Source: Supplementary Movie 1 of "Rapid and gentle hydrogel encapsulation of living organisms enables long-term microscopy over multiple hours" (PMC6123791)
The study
The authors place live animals, mainly the nematode Caenorhabditis elegans, in a solution of PEG-diacrylate (PEG-DA) with a photoinitiator, a polymer mix that can be crosslinked by light, and test how polymer concentration, light source and buffer affect the mounting.

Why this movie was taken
It belongs to the basic description of the crosslinking step. Young adult C. elegans (strain not stated) are in three separate disks of PEG-DA solution in one field, labelled 12% (upper left), 20% (right) and 15% (lower centre). The animals were not cooled beforehand. A 312 nm UV lamp is turned on at 0:06; the text 'UV on' marks exposure. The image is greyscale, with no fluorescent marker; the blue area at lower left is probably light from the lamp (not stated). The printed clock appears to be real time in min:s, 0:00 to 0:38; playback is 5x. The paper's crosslinking videos were taken on a stereoscope at 1 frame per second, probably including this one. No scale bar.

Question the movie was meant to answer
How do the worms in each disk behave before and during UV exposure, and does this differ between polymer concentrations?

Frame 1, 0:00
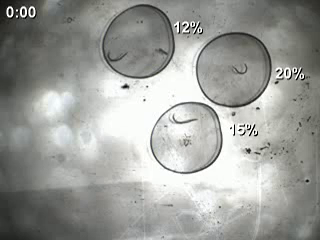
Young adult C. elegans lie in three separate disks of PEG-DA solution that is still liquid, since the UV lamp has not yet come on. Each worm is a roughly millimetre-long tube held under internal pressure inside a flexible cuticle. Motor neurons contract body-wall muscle on one side while inhibiting the opposite side, and because worms lack circular body muscle, this alternation drives all of their bending. In liquid, C. elegans typically thrashes, flipping between C-shaped bends about once or twice a second.

The poses here fit that swimming pattern: the worm in 20% is curled into a deep C, while those in 12% and 15% make shallower hooks. A second, much shorter dark form near the rim in 12% could be another animal or debris. Several outlines look doubled because each worm has a fainter parallel copy, probably a shadow or reflection; this is not a sign of movement.

UV should split the photoinitiator into radicals that link the acrylate ends of PEG-DA into a mesh around the worm. Once the gel resists its muscles, bending should fail even if the nerves still drive it. More polymer should give a stiffer, perhaps faster-forming mesh, so the test is whether stopping time differs between disks. UV could itself also alter behaviour, since C. elegans senses and avoids short-wavelength light.

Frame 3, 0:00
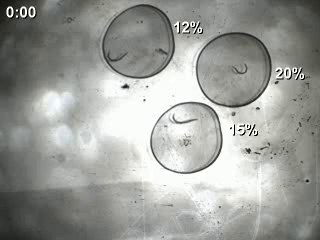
None of the worms in 12%, 15% or 20% changes its bend or position here, but this does not show that they are at rest. The clock still reads 0:00, and if the camera recorded about one frame per second, these are probably repeats of a single exposure. A swimming worm can complete a whole bend between such exposures, so its muscles would have had no recorded time in which to reveal a stroke. The UV lamp is also still off, so crosslinked gel cannot explain the fixed poses. Whether the animals are actively bending in the liquid polymer, and whether the denser 20% solution already slows them, can only be judged once the clock advances.

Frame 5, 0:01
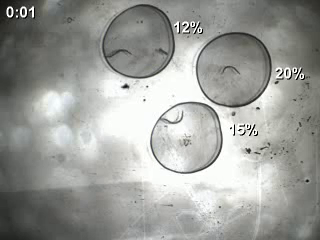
The worms in all three disks are bending actively while the polymer is still liquid and the UV off. In 12% and 20%, the upward-opening curve has become a downward-opening arch, so bending has probably passed from muscle on one side of the body to muscle on the other, although a roll of the worm could also contribute. In 15%, the strong bend has moved from one end of the worm to the other without changing side, and the animal has shifted toward the rim.

The 20% worm reverses its curve and moves sideways by a sizeable part of its body length, so even this solution does not block its muscles or hold it in place. One-second sampling can hide whole strokes, however, so beat rates cannot be compared between disks.

The short dark form near the 12% rim does not bend or move within the disk, which favours debris over a second swimming worm, though a quiet animal is not excluded.

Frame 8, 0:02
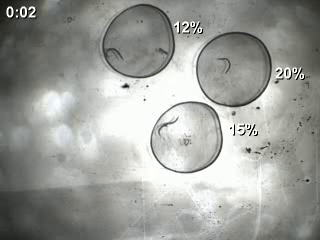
All three worms keep bending before the UV comes on, and the 15% animal now shows that its body wall can contract in opposite senses along its length. It has gone from one strong hook at one end to an S, so muscle on one side is probably shortened in one half and muscle on the other side in the other half. This is what a bend travelling along the body produces, as each segment lags the one before it.

The 12% worm has tightened its arch against the disk edge without changing side. The 20% worm has swung its arch into a hook facing sideways and shifted position, so its body still turns freely in the most concentrated mix.

In other work, thicker fluids push C. elegans from C-shaped swimming towards slower, S-shaped undulation. Viscosity could therefore contribute to the 15% pose, but the worm in 20% keeps a single bend, and swimmers can also pass through an S between C-bends.

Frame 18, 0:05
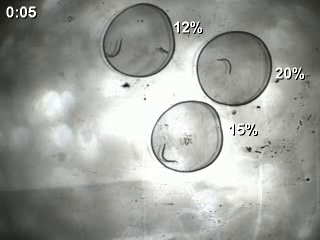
All three worms still bend and turn freely in the liquid polymer just before the lamp comes on, so any later stop can be judged against vigorous movement in every mix. The 20% worm passes from almost straight to a tight coil and back to an open hook at successive one-second steps. Its muscles can therefore fold the body fully even in the most concentrated solution. The coil resembles the deep turns C. elegans uses to change direction, but may simply be an extreme swimming stroke.

The 15% worm reverses its curve and advances along the rim by roughly a body length in three seconds, so its bending produces net travel. The 12% worm flips its arch into an upward-opening curve, then keeps that side in each sample, with one end near the rim.

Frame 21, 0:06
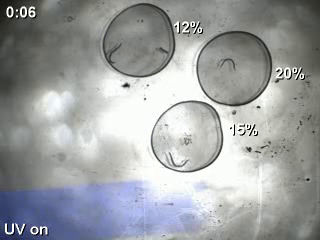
All three worms are still free to bend as the UV comes on, so the polymer has not gripped them by this first exposed image. The 12% worm has switched its curve to the opposite side along the rim, probably as the opposing body-wall muscle took over. The 15% worm keeps the same bending side but has moved along the rim and turned its L into a shallow U. In 20%, the hook has become a more symmetrical arch, its bend now nearer mid-body.

These changes span lamp onset, so some or all of the movement may have come before the light. The radicals should now be starting to link PEG-DA chains, but dissolved oxygen typically consumes the first ones and delays gelling. *C. elegans* can also sense UV through the receptor LITE-1, but these poses resemble the earlier swimming and show no clear escape response. The clock stays at 0:06 with unchanged poses, probably one repeated exposure, so this is not yet immobilization.

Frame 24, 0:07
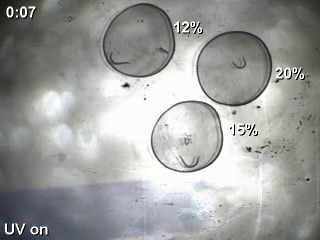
All three worms still bend and travel about a second into UV exposure, so any PEG-DA network formed by now is too weak to hold them. This is the first movement bracketed by two exposed images, unlike the previous step, which spanned lamp onset. The 20% worm gives the clearest evidence: its arch has become an upward-opening U and the body has shifted by nearly half its length, consistent with opposing body-wall muscle taking over, though a roll is also possible. The 15% worm keeps its bending side but slides along the rim and closes into a more even U. The 12% worm swings one end away from the rim, straightening most of its body while a bend remains near the other end.

The most concentrated mix therefore shows no early arrest, which fits a delay while oxygen scavenges radicals, though gelation cannot be seen directly. No worm shows a distinct UV response; these still look like swimming strokes.

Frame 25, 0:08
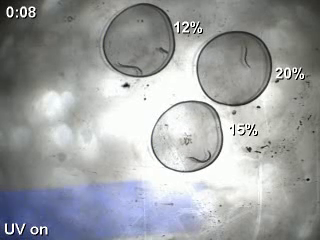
All three worms still swim freely about two seconds after lamp onset, so no mix yet resists their muscles enough to stop them. The 20% worm opens its U into a nearly straight, shallow S standing lengthwise in the disk. Muscle on the shortened side has probably relaxed as the wave moved on, helped by the springy cuticle and internal pressure. Near-straight poses also occurred before UV, so this need not mean stiffening.

The 12% worm travels along the rim by roughly a third to half of a body length and now arches the opposite way, with its bend near one end. The 15% worm also advances along the rim by nearly half its length, and its U becomes a hook at one end with a slight counter-curve at the other, like its earlier S.

The stray lamp light returns to its 0:06 brightness after a dip at 0:07. It was already bright at onset, so this gives no sign of a slowly warming lamp, and oxygen scavenging remains a plausible reason for the lack of arrest.

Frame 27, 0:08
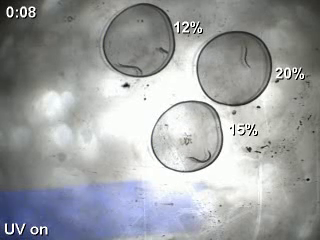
None of the three worms changes its bend or position here, but the clock stays at 0:08, so this is probably the same exposure repeated and not the moment the gel takes hold. All three worms hold their poses together, in 12%, 15% and 20% alike, and the same happened at 0:00 before any UV, when crosslinking could not have been the cause.

The next clock step will be more telling. A worm gripped by a PEG-DA mesh should keep nearly the same pose and place from one second to the next, perhaps with only small movements where the gel still yields. The nearly straight 20% worm is the one to watch: if its body-wall muscles can still fold it into a deep bend, the most concentrated mix remains fluid enough for swimming.

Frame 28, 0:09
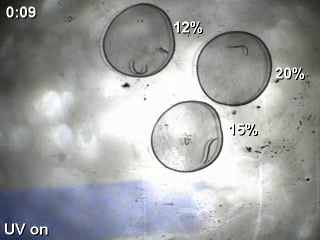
About three seconds into UV, all three worms still make large swimming movements, so no PEG-DA mesh yet holds them. The 20% worm passes the test I set: its nearly straight body has become an L with a sharp bend near one end, and its long arm now lies across the disk. Its body-wall muscles can still fold and turn it in the densest mix. The nearly straight long arm need not mean that gel is stiffening around it, because L-shaped poses also occurred before UV.

The 12% worm replaces its arch with a deep, upward-opening U at the rim, probably as muscle on the opposite side contracts. The 15% worm opens its hook into a shallow S and advances along the rim by a sizeable part of its length.

Oxygen scavenging remains a plausible cause of the delay, but the frames cannot show it.

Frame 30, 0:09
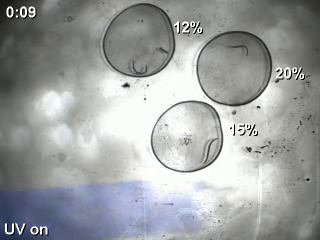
None of the worms in 12%, 15% or 20% changes its bend or position, but the clock stays at 0:09, so this is probably the same exposure shown again and says nothing yet about the gel's grip. All three had been moving freely up to this exposure, and mixes of different polymer content would be unlikely to seize them at the same instant.

The sharp bend in the 20% worm is a useful marker for the next second. Its springy cuticle and internal pressure tend to straighten the body, so in liquid a bend this tight should last only while muscle on its inner side stays contracted, and swimming normally moves it on quickly. If the same bend persists in the same place as the clock advances, the surrounding mesh may be holding it, although a pause in swimming could look similar.

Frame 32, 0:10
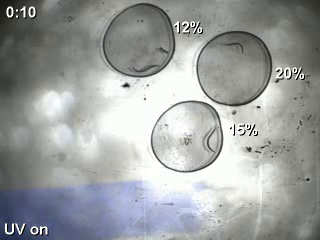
About four seconds into UV, the 20% worm shows the first change that could mean resistance from a forming PEG-DA mesh, while the other two still swim. It keeps the sharp bend I marked, on the same side and near the same end. The body has only slid roughly a sixth of its length, with a slightly rounder corner and a faint counter-curve in the long arm. At every earlier clock step this worm had reshaped or turned much more.

The 12% worm opens its deep U into a shallow S along the rim, and the 15% worm folds from an S into a C while advancing, so their body-wall muscles still work against fluid. That order fits denser polymer gelling sooner, since more acrylate ends are available to link. But one quiet second is weak evidence: the worm could be pausing, or could have completed a full stroke between samples. Because it still slid, any gel is at most partly restraining.

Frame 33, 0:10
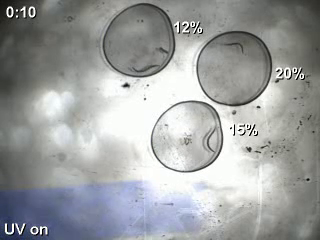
None of the worms in 12%, 15% or 20% changes its bend or position, but the clock stays at 0:10, so this is probably the same exposure repeated. It adds no second interval of stillness for the 20% worm, whose possible resistance still rests on the single step from 0:09 to 0:10.

The next clock step can help separate a pause from a grip. A pausing worm in liquid can relax the muscle holding its sharp corner, and its elastic, pressurized body should then unbend or drift. A worm caught in a PEG-DA mesh would be held in that bend even with its muscles relaxed, and continued contractions would produce only small twitches around a fixed outline. The 12% and 15% worms, both still swimming at the last real step, remain the comparison for whether polymer content sets the order of arrest.

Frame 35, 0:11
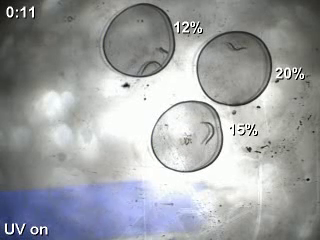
About five seconds into UV, no PEG-DA mesh yet grips any of the worms, and the 20% animal's sharp corner has not persisted. That worm now has an upward-opening bend near mid-body with a counter-curve toward one end, so opposing body-wall muscles have probably taken over along much of its length. The quiet step I read as possible resistance was therefore more likely a pause or sampling coincidence.

The 20% body now holds several tighter bends at once and spans a shorter distance end to end. In other work, thicker fluids shorten the undulation wavelength of C. elegans, so rising viscosity before gelation could contribute, but part of the body may also be tilted out of view.

The 15% worm has reversed its C, now bulging toward the rim, and the 12% worm has pulled its shallow S into a deep arch. Both still bend strongly, so polymer content has not yet set an order of arrest.

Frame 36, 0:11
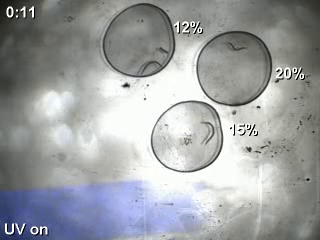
None of the worms in 12%, 15% or 20% changes its bend or position, but the clock stays at 0:11, so this is probably the same exposure repeated and tells us nothing about whether a PEG-DA mesh has begun to resist their muscles. Each worm had reshaped strongly over the last real second.

The poses do set up the next comparison. The 20% worm holds opposite bends along its short, wavy outline, which in liquid should travel along the body as successive muscle segments contract and relax. A forming gel would probably shrink that movement before stopping it, leaving the bends nearly in place while the ends still twitch. The 15% worm's C and the 12% worm's arch should likewise flip or slide along the rim if their surroundings are still fluid. Because one quiet step has already misled me in 20%, arrest needs several clock steps of unchanged posture.

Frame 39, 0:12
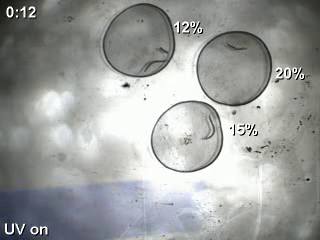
About six seconds into UV, the 15% worm loses its forward travel, the 12% worm still slides along the rim, and the 20% worm reshapes almost in place. In 15%, the main bend has passed from mid-body to the trailing end and the leading half has swung toward the rim, as in a muscle wave running backward. In each second up to 0:11 this animal had travelled roughly 0.3 to 0.5 of a body length. Now the middle of its body shifts by less than a tenth, so the stroke still works but hardly pushes it along. Thickening polymer could do this, as could one inefficient stroke or a turn.

In 20%, the opposite bends have relaxed into one shallow curve, so muscles and elastic body can still change its shape, but its ends have shifted little. That could be early resistance or a weak stroke, and one such step has already misled me. The 20% body uncurled without spanning more distance, so its short outline at 0:11 was probably due more to tilt than to the viscosity effect I suggested.

The 12% worm keeps its arch but slides along the rim and straightens one half.

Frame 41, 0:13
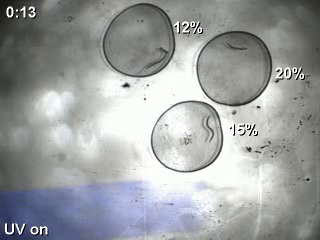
About seven seconds into UV, the 20% worm is the first to keep both its shape and its place over a full second, while the other two still bend strongly. Its shallow curve stays almost unchanged, without even the slide seen at 0:10. Following a second in which it reshaped nearly in place, this strengthens the case for a PEG-DA mesh resisting its body-wall muscles. A pause is still possible, especially since a shallow, relaxed pose needs little muscle activity.

The 15% worm turns its hook into an S: opposite-side muscle has probably shortened its leading half while the older bend moves further toward the trailing end. For a second step running the wave brings almost no travel, so its surroundings still yield to bending but may already resist sliding. The 12% worm advances about a fifth of its length along the rim until its leading end meets the outer tip of the short dark form, opening its arch into a shallow S. Denser polymer gelling first would fit this order, pending another still second in 20%.

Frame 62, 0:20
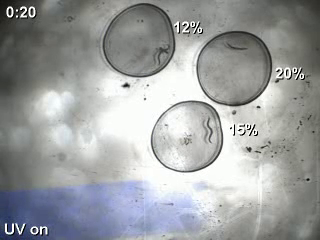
By about fourteen seconds into UV, crosslinked PEG-DA probably holds all three worms, and the gel seems to have gripped the body before the ends. The 20% worm keeps the shallow curve and place it had at 0:13, so the pause I allowed for is now unlikely.

The 15% worm bends once more without travelling: its S becomes a longer, straighter S at 0:14 and a shallower wave with more bends at 0:15. From then on the wave stays put while only the trailing end curls and uncurls, until that too is essentially still by 0:18. In other work, C. elegans makes shorter waves in more viscous surroundings (PMC4277086), so its muscles probably worked against a thickening mix before the gel set around that pose.

The 12% worm pivots steeply inward from the rim at 0:15, beside the short dark form, then keeps its place. Its leading end still folds and draws back until 0:18, and it shows no clear change after that. UV damage could also quiet muscle, but ends that move while the rest of the body is fixed point to restraint more than to whole-body paralysis. The 20% worm stopped first; the 15% and 12% worms settled within about a second of each other, too close to rank at this sampling.

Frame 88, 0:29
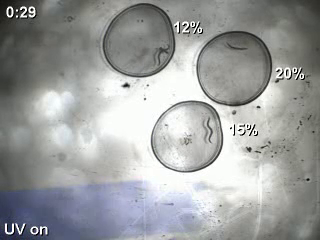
All three worms stay held by what is probably crosslinked PEG-DA, now about 23 seconds into UV. Each keeps the curve and place it had nine seconds earlier, and the 12% worm is as still beside the short dark form as the other two. Polymer content may therefore affect how soon a worm is held, but all three mixes end in restraint at this scale.

The 15% worm's wave is the most telling pose. A paralysed worm in liquid would be expected to lose such alternating bends as its elastic, pressurized body relaxed, so gel support explains their persistence better than UV damage alone.

Stillness does not show that the nerves and muscles are silent. In a close-up movie from the same paper, a worm embedded in 20% gel in buffer draws its head back along its own mould and keeps bending inside it, whereas one in sodium azide hardly moves. Muscles here may likewise be contracting against the mesh, and pharyngeal pumping or small twitches would be too fine to see.

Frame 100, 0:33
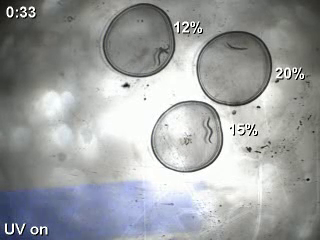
All three worms remain held in place about 27 seconds into UV, with no change of outline over four more seconds. The stray lamp light, which rises and falls from one exposure to the next, confirms that these are fresh exposures, so the stillness belongs to the worms and is not a repeated image as in some earlier steps. Before gelation, a single second was enough for any of them to reshape.

The most dilute mesh holds its worm as well as the others at this scale, so even 12% is stiff enough to resist swimming strokes. Further linking of acrylate ends may be stiffening each gel, but a worm already held cannot report it. The 15% worm still keeps its alternating bends, which favours outside support over limp paralysis. UV may nevertheless have weakened nerve or muscle as well; telling these apart would require freeing a worm to see whether it swims again.

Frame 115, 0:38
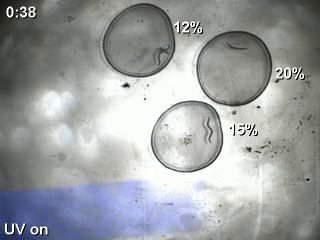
All three worms stay held to the end of the movie, about 32 seconds into UV. None changes its curve or place over these five seconds. The 15% and 12% worms have now kept their poses for about 20 seconds, including the alternating bends in 15%, and the 20% worm its shallow curve for about 25. Before gelation, each animal could reshape within one second, so a PEG-DA mesh resisting the body-wall muscles remains the best explanation, with UV harm a possible addition.

Across the movie, every mix allowed vigorous swimming before UV and for several seconds after it. The 20% worm stopped bending first, about 7 seconds into UV. The other two were pinned by about 9 seconds and lost their last end movements by about 12, with 15% only about a second ahead of 12%. The 15% worm did stop travelling earlier, at 0:11, while the 12% worm slid along the rim until 0:14. In other work, more PEG-DA also shortens gelation (PMC8001310). With one clear worm per disk, the order is only suggestive. The movie shows restraint but not survival, because no worm is released and pharyngeal pumping cannot be resolved.

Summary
*C. elegans* swims by contracting body-wall muscle on opposite sides in turn against a pressurized, elastic body. UV activates the photoinitiator, whose radicals link PEG-DA chains into a mesh; once that mesh outweighs muscle force, bending should stop. From 0:00 to 0:05 all three worms bent, turned and changed place in liquid polymer, and the 20% worm could coil tightly. After UV began at 0:06, vigorous movement continued for several seconds, probably while oxygen consumed early radicals. The 20% worm reshaped nearly in place at 0:12, then kept its shallow curve from 0:13. The 15% worm stopped travelling at 0:11 but went on bending, and from 0:15 lay in a shorter-wavelength wave with only its trailing end moving until about 0:17. The 12% worm slid along the rim to 0:14, pivoted inward at 0:15, and moved only its leading end until 0:18. All three then stayed fixed to 0:38. Ends that moved while the body was pinned, and lasting alternating bends in 15%, favour restraint by gel, though UV harm to nerve or muscle may add to it.

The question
The movie answers clearly how the worms behave, and partly whether concentration matters. All swim before UV (0:00 to 0:05), none stops bending at lamp onset (0:06 to 0:11), and all are essentially still from about 0:18. The 20% worm stops first, about 7 s into UV (0:12 to 0:13). The 15% and 12% worms are both pinned by about 9 s (0:15) and lose their last end movements by about 11 and 12 s, a gap no larger than the sampling interval. Travel separates them better: the 15% worm moved roughly 0.3 to 0.5 body lengths per second until 0:11 and then almost none, whereas the 12% worm kept sliding until 0:14. This fits denser polymer gelling sooner, as measured for PEG-DA elsewhere (PMC8001310). However, each disk has one clear worm, one-second sampling hides strokes, pauses resemble arrest, and the 12% worm ran into a dark form at the rim. Swimming speeds before UV cannot be ranked.

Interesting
The 15% worm lost travel about four seconds before it lost bending, then was fixed in a wave with more, shorter bends than its swimming poses (0:12 against 0:38). Rising resistance may have pushed it toward a crawling-like gait, since thicker fluids shorten the wave in other work (PMC4277086), or its body may have buckled in setting gel. I am confident in the shape change and less so in its cause. Fast imaging with muscle calcium reporters, alongside gel stiffness measurements, could separate these.

All three worms ended near a rim, and the 15% and 12% worms travelled along it. Undulating swimmers often gather at boundaries, but three animals could do so by chance. Oxygen at the rim may also slow gelling; in PEG-DA droplets, curing starts at the centre for this reason (PMC9268728). Position could therefore confound the stopping order. Tracking many worms, with and without oxygen removed, would test both.

Held worms need not be inactive. In the paper's close-up movie, a worm in 20% gel in buffer draws back along its own mould and keeps bending, while one in azide hardly moves; such movement may be too fine to see here. No worm showed a distinct reaction when UV began, although *C. elegans* can sense UV, but ongoing swimming could mask one. Comparing wild-type and *lite-1* mutants under UV without photoinitiator, at high frame rate, would help, and would also reveal direct UV paralysis.

